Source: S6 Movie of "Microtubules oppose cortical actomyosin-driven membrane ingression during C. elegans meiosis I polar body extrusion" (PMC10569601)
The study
The authors film live C. elegans oocytes during meiosis I, dissected out of the worm (ex utero), on a spinning disk confocal. They study kinetochore proteins, microtubules and the oocyte surface. KNL-1 is a kinetochore scaffold protein already known to be found also in small structures called linear elements, in the spindle and throughout the oocyte; the authors call those near the surface sub-cortical patches.

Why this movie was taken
To compare KNL-1 with and without nocodazole, a drug that depletes microtubules. Cyan is GFP-tagged KNL-1; magenta is mCherry::H2B (chromosomes). Nine oocytes: top row, three controls (by the methods, solvent DMSO only); middle and bottom rows, six in nocodazole. Chromosomes are at the left, anterior end. Each image merges projections of five surface-most planes and five internal planes containing most chromosomes. Planes are 1 µm apart; the methods give 10 s between time points. No clock or scale bar is visible in the frames seen; panels may not all last equally long.

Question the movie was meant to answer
Do the KNL-1 structures depend on microtubules for their localization or dynamics?

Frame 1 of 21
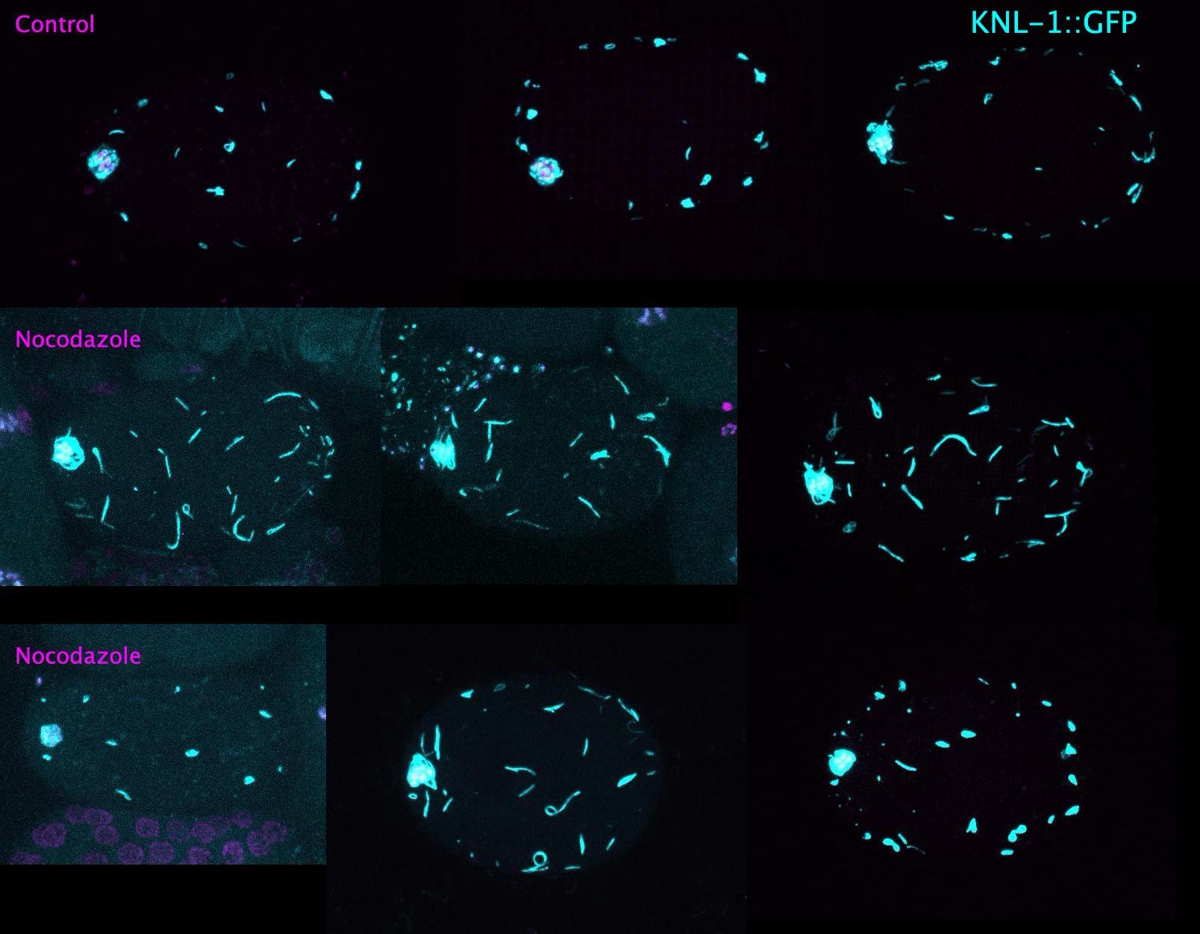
These are oocytes in meiosis I, each with its chromosomes at the anterior end. KNL-1 is the scaffold of the kinetochore network that, with the NDC-80 and MIS-12 complexes, couples chromosomes to microtubules. In worm oocytes it is known to coat meiotic chromosomes and also to build linear elements with no chromosome inside. The oocyte has no centrosomes, so its microtubules form an acentrosomal spindle around the chromosomes and a sparse network near the surface. Nocodazole tests whether that network is needed to place, shape or disassemble the KNL-1 structures.

In all nine oocytes KNL-1 has already assembled in both places: densely around the H2B-marked chromosomes, and as separate patches around the cell edge and over the surface. Patches that seem to lie mid-cell probably belong to the surface planes merged into the image. Patches are therefore present despite the drug, though one frame cannot show whether they formed before it acted.

Control patches are mostly short and compact. In four nocodazole oocytes many are long, curved rods, with an occasional ring, and rods crowd the chromosomes. The other two, at either end of the bottom row, have mostly compact patches. Microtubule loss may let elements lengthen, but differences in meiotic stage could also explain this variation.

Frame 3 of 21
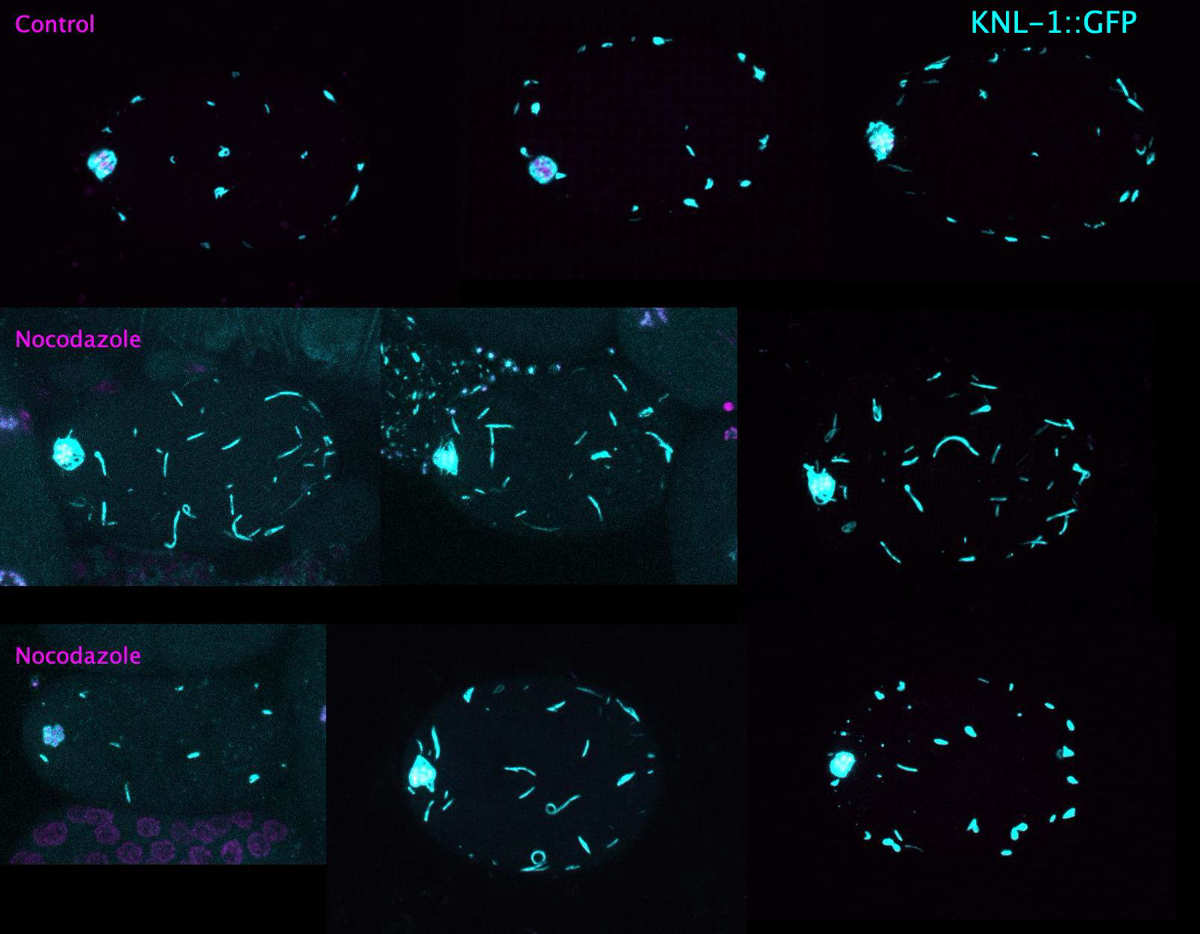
Over this interval, about 20 s if each frame is one time point, the KNL-1 assemblies mostly hold together while being jostled. In nocodazole, individual rods, the hooked element and the ring can be recognised again with much the same length and curvature. They are therefore stable on this timescale, and the long rods were probably built before recording began or grow too slowly to see here.

Some elements still shift or pivot in the drug. In the oocyte with few compact patches, one short rod near the lower edge swings from oblique to nearly perpendicular to that edge. Control patches also make small shifts. If nocodazole has removed most microtubules, such movement does not need an intact network. Cytoplasmic flow or the actomyosin cortex could supply it, though neither is labelled.

KNL-1 remains around the chromosomes in both conditions, and most oocytes keep at least nine-tenths of their surface signal. The patch-poor drug oocyte is the exception: its patches and its chromosomal KNL-1 both weaken. The whole field also dims after the first frame, but the patches go on losing signal faster than their surroundings, so this cell has probably begun disassembly ahead of the others.

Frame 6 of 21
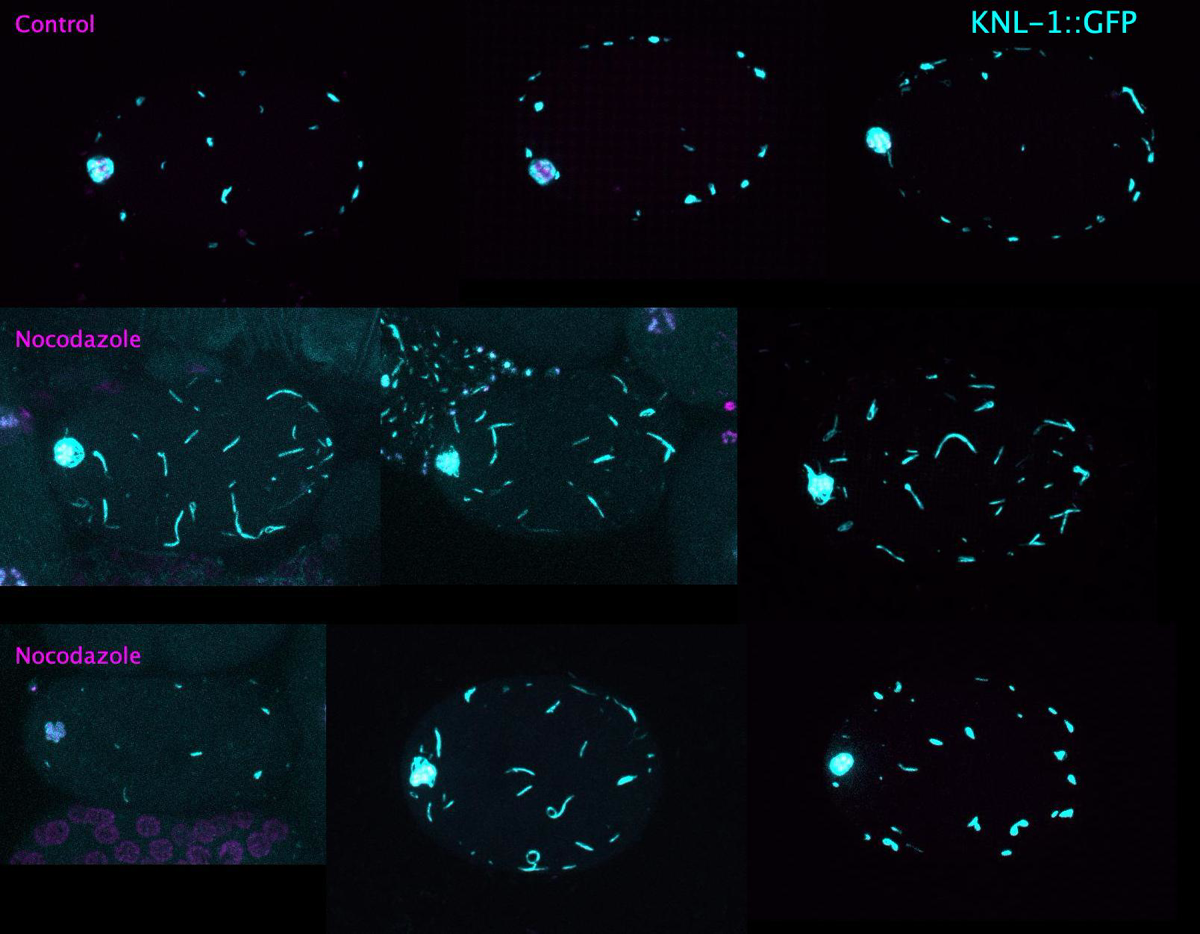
KNL-1 assemblies are now being remodelled locally, with or without the drug. In the first nocodazole oocyte, the curved element straightens and meets a straight rod at one end and another rod at its other end, forming a long L-shaped chain. In the third control, two neighbouring posterior rods meet and become one straight rod. This suggests that elements can lengthen by end-to-end joining as well as by adding subunits, although overlap in the merged planes could mimic it. Most other long rods in the drug keep their shape.

KNL-1 around the chromosomes becomes more compact in the third control and the second nocodazole oocyte, as projecting rods draw in or detach. In the last nocodazole oocyte, small puncta near the chromosomes disappear and a faint haze appears there, while the larger patches persist. The puncta may have dissolved there, or fused or moved out of the imaged planes.

The patch-poor drug oocyte loses about half of its remaining surface KNL-1 and over a quarter of the KNL-1 on its chromosomes. Its surroundings dim by only a few per cent, so disassembly is more likely than bleaching. Started without an intact microtubule network, if the drug has worked, it seems to set its own earlier clock.

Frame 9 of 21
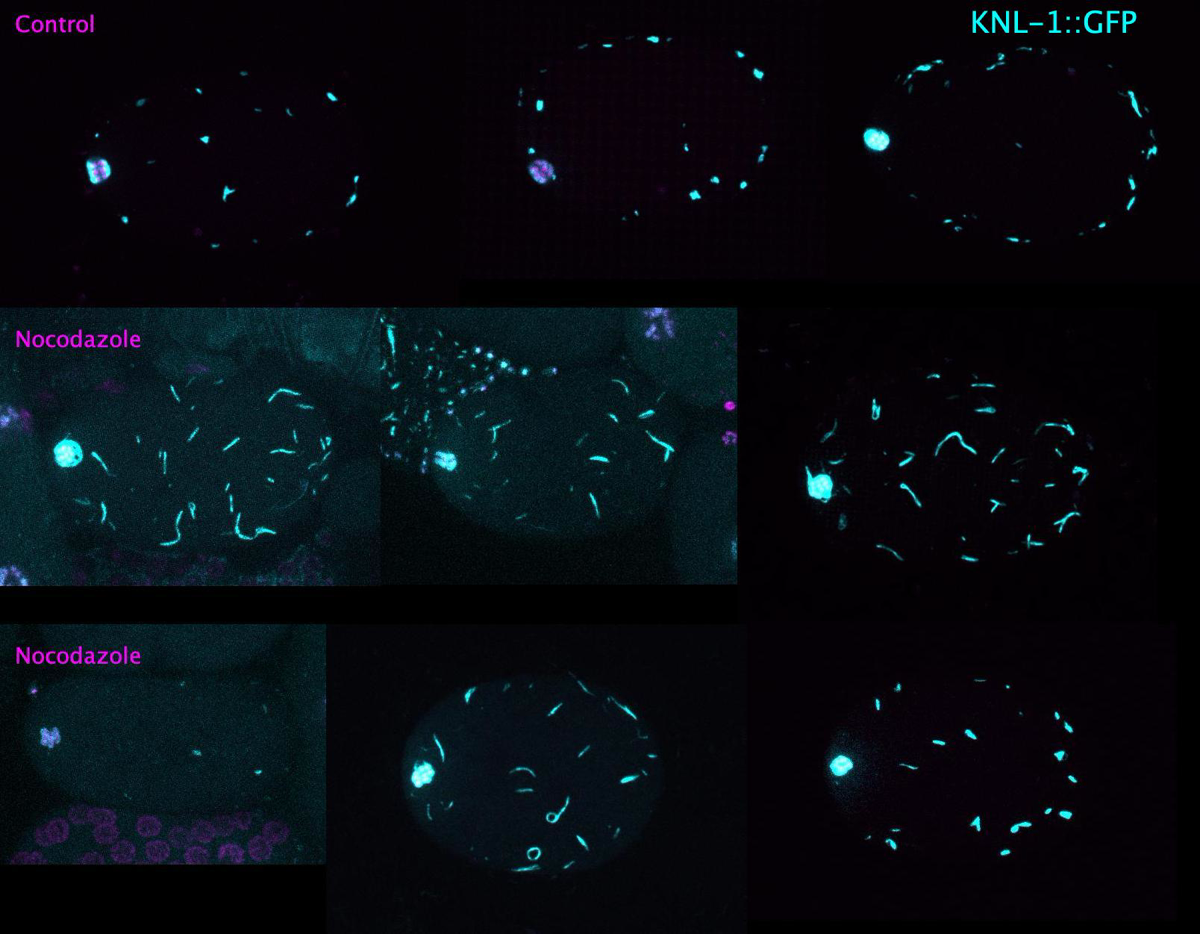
KNL-1 is now leaving both the chromosomes and the surface in most oocytes, and the order differs between cells. The second control loses KNL-1 from its chromosomes fastest, about half in this interval, while its patches fall by a fifth. In the last drug oocyte the surface pool falls faster instead. In the second drug oocyte both pools drop by about a third: the dense mass thins and exposes more H2B, while the bigger rods farther away persist. Projecting rods draw in or detach in the third and fifth drug oocytes. Such clearing probably does not need an intact microtubule network.

In the first control, KNL-1 comes to flank the H2B signal on two sides and the bivalents stand in ordered rows, which probably reflects their alignment on the spindle shortly before they separate.

The patch-poor drug oocyte loses two-thirds of its remaining patch signal while its chromosomes lose only about a sixth of theirs, so bleaching alone is unlikely.

Elsewhere in the drug, an arch develops kinks and one rod resolves into two strands. The straight rod of the L-shaped chain separates again, so that contact was brief, but the joint at the chain's other end holds, as does the fused rod in the third control. End-to-end joining therefore remains possible with or without the drug. So far patches have jittered less in the drug than in the controls, so microtubules may supply part of the movement.

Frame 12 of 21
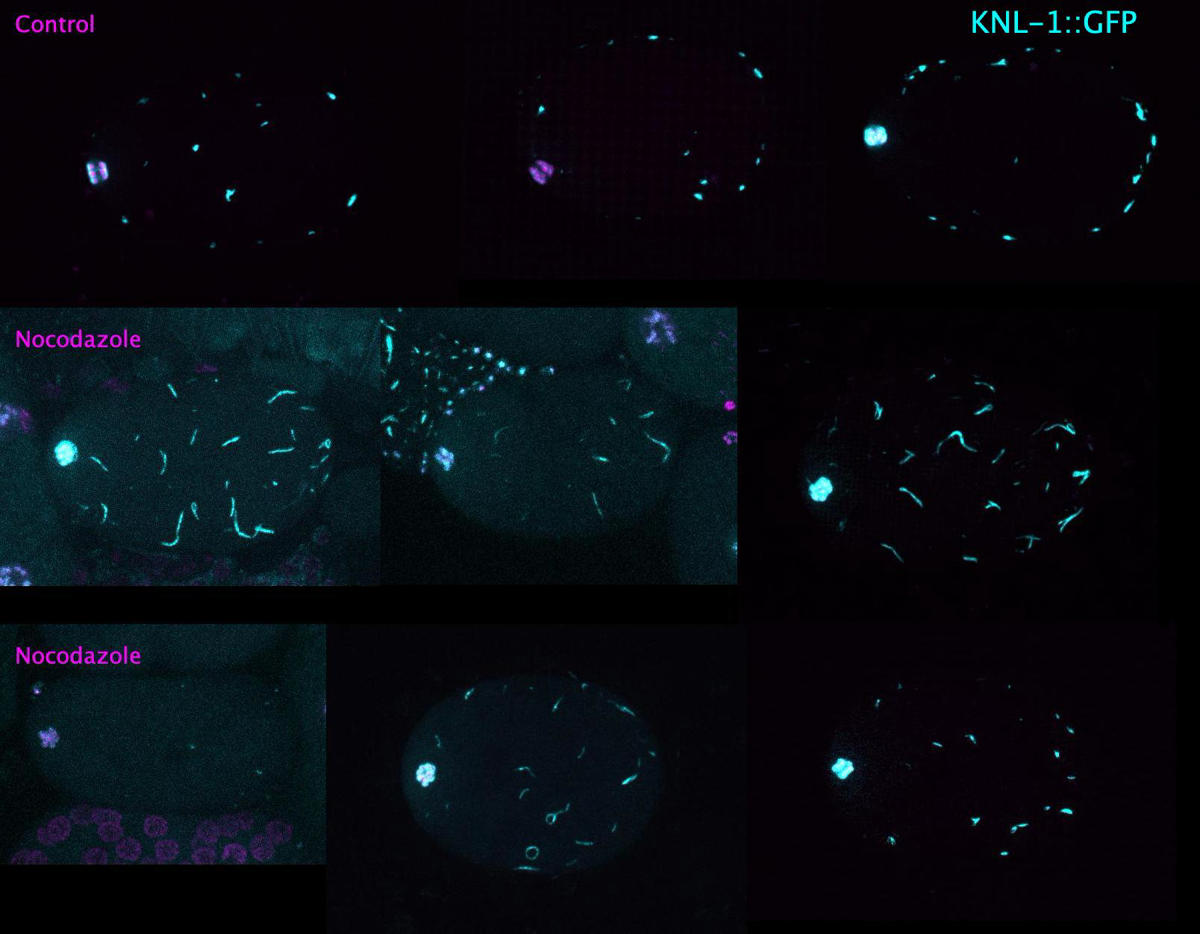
Anaphase I is beginning in two controls while KNL-1 structures come apart in nearly every oocyte. The first control's H2B splits into two parallel plates with KNL-1 still on them, and the second control's H2B parts into two bars that keep little KNL-1. The third control is still one mass with a two-sided outline. In each of the first two, the surface patches fall below half their starting signal as the homologs part, which suggests one cell-cycle switch, probably a change in kinase and phosphatase activity, acts on both.

Disassembly proceeds in nocodazole too, so it probably does not need an intact microtubule network. The second, fifth and last drug oocytes keep only about a fifth of their surface KNL-1, the third about half, and the patch-poor one is nearly empty. The first keeps about two-thirds, so each cell runs its own clock.

Many fading rods and rings in the drug keep their outline and length while they thin, as if subunits leave all along the element. The loss is uneven in places: one limb of the arch in the third drug oocyte fades before its crown. In the third control, by contrast, the fused posterior rod shortens toward a compact body while staying bright.

Most drug-treated chromosomes form rosette-like clusters, which could be end-on views of ordered bivalents. In the last drug oocyte a cleft now divides the H2B, so its chromosomes are also becoming two-sided.

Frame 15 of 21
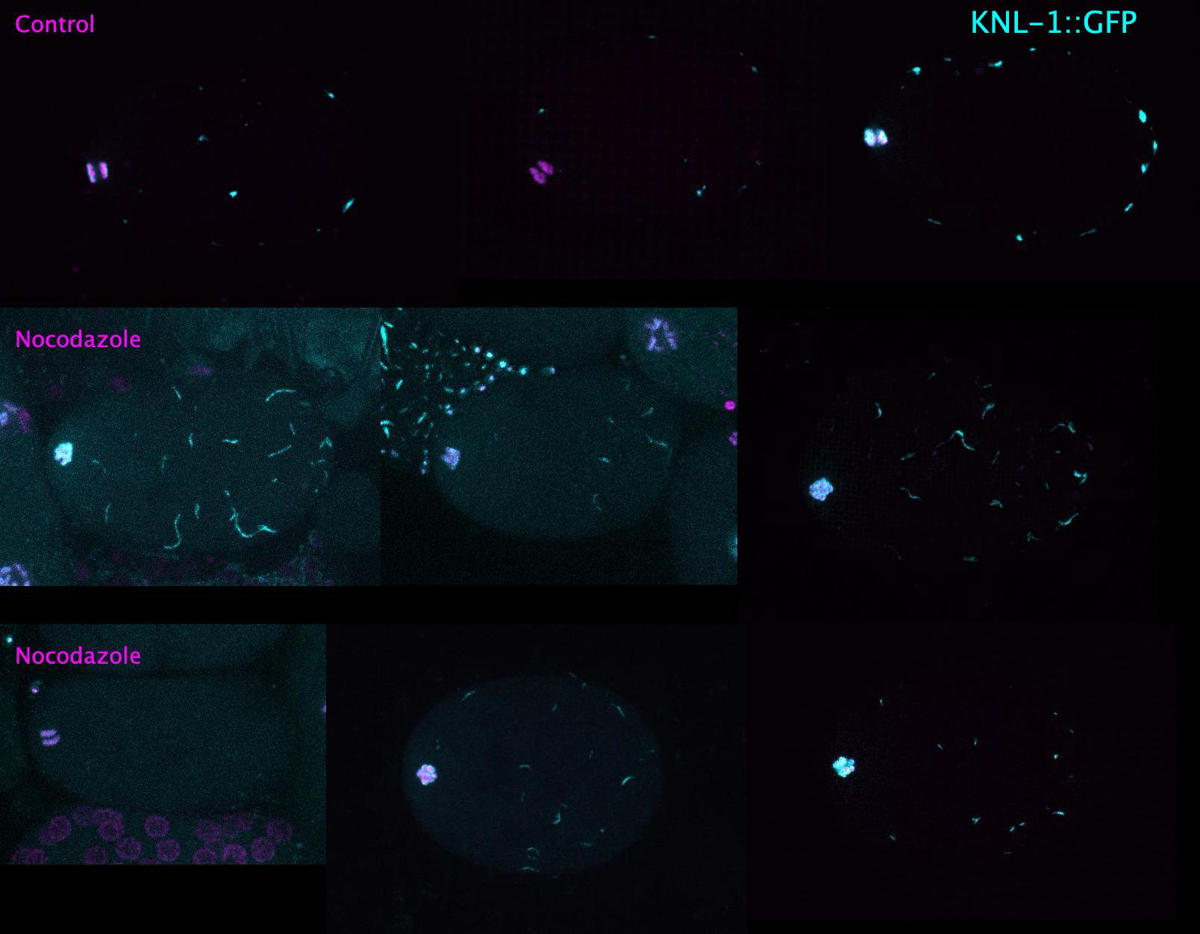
All three controls are now in anaphase I. The first control's plates are clearly apart, the second control's bars edge apart more slowly, and the third control's H2B and KNL-1 split into two lobes. Their surface KNL-1 keeps falling with this, furthest in the first two. In the third control the long posterior rod has shortened to a compact bright body, so the control element condenses before it fades.

In nocodazole, the first oocyte has now joined in: its long rods lose more than half their signal while mostly keeping their outline, and its KNL-1 shrinks from a broad shell to a lobed coat on the chromosomes. KNL-1 also falls on the chromosomes of the third and fifth drug oocytes, exposing H2B. Disassembly at the surface and on chromosomes is therefore probably coupled to the cell cycle, and does not need an intact microtubule network.

The last drug oocyte now shows two H2B bars and a small separate body, but the bars are not moving steadily apart. The patch-poor drug oocyte changes in one step from a rosette to two parallel bars. Because the bars appear fully formed, an end-on array turning sideways is more likely than rapid separation. Either way, chromosomes can reach a two-sided arrangement in the drug. Some spindle microtubules may have survived, but tubulin is not labelled.

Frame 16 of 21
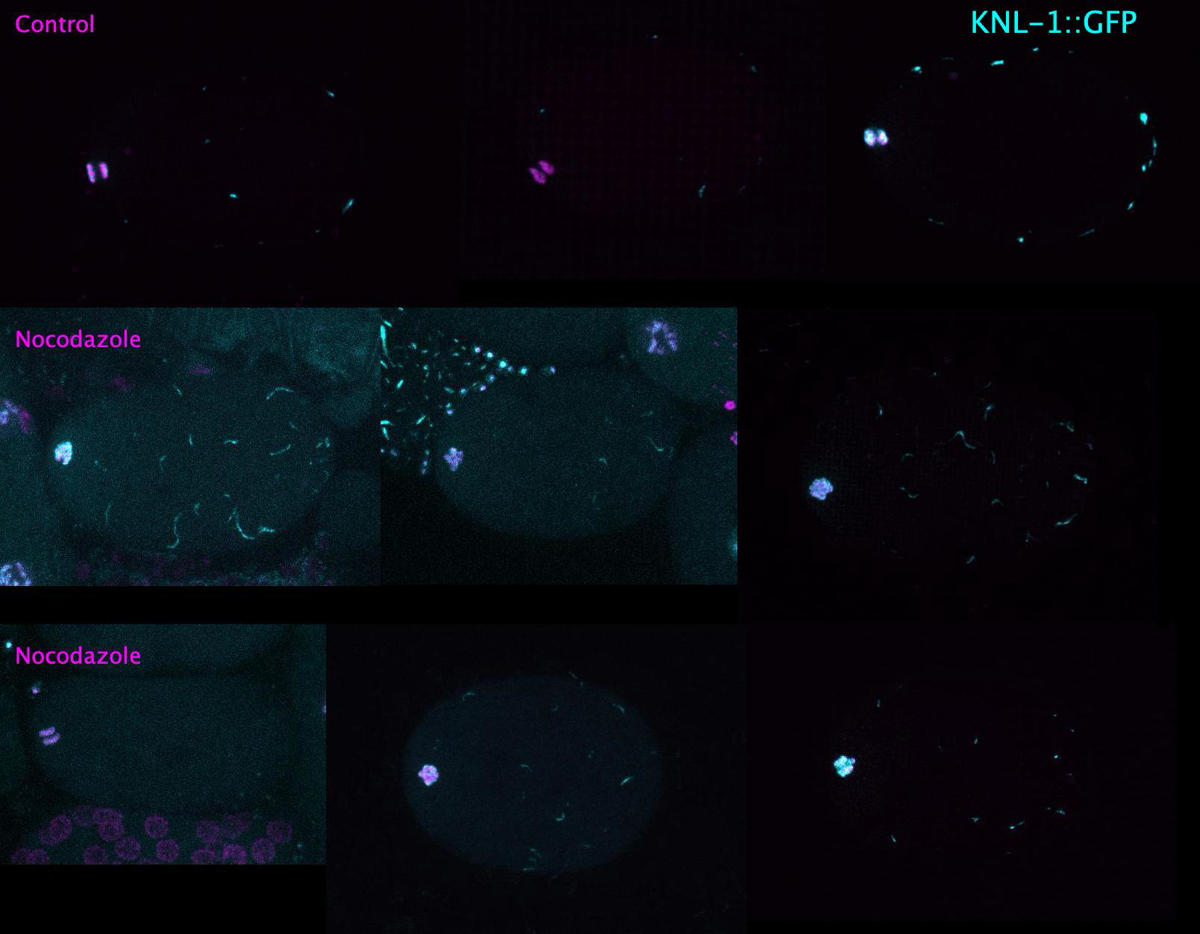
KNL-1 disassembly continues in both conditions, and the long rods in the drug now break up as they thin. In the first drug oocyte, the large hooked rod becomes thin and uneven, while the S-shaped rod dims along its whole length. The ring in the fifth drug oocyte is now mostly short remnants. Subunits probably leave all along each element until its weakest stretches give way. KNL-1 on chromosomes in neighbouring cells beside the first drug oocyte does not fade with these rods, which argues against bleaching alone.

The chromosomes are losing KNL-1 too: H2B shows more clearly in the first two drug oocytes and the third control. The second control's patches nearly vanish. Control chromosome masses draw slightly farther apart, whereas the two bars in the last drug oocyte do not, as expected if spindle microtubules are missing.

The patch-poor drug oocyte keeps its paired bars at almost the same spacing, so they are not visibly segregating. A small H2B- and KNL-1-positive body near its anterior edge has been there since the start. It is unlikely to mark a cell already in meiosis II, because this cell began with surface patches, and a control oocyte followed into meiosis II in the same study reloads KNL-1 on chromosomes without visibly rebuilding patches. Its origin is unclear.

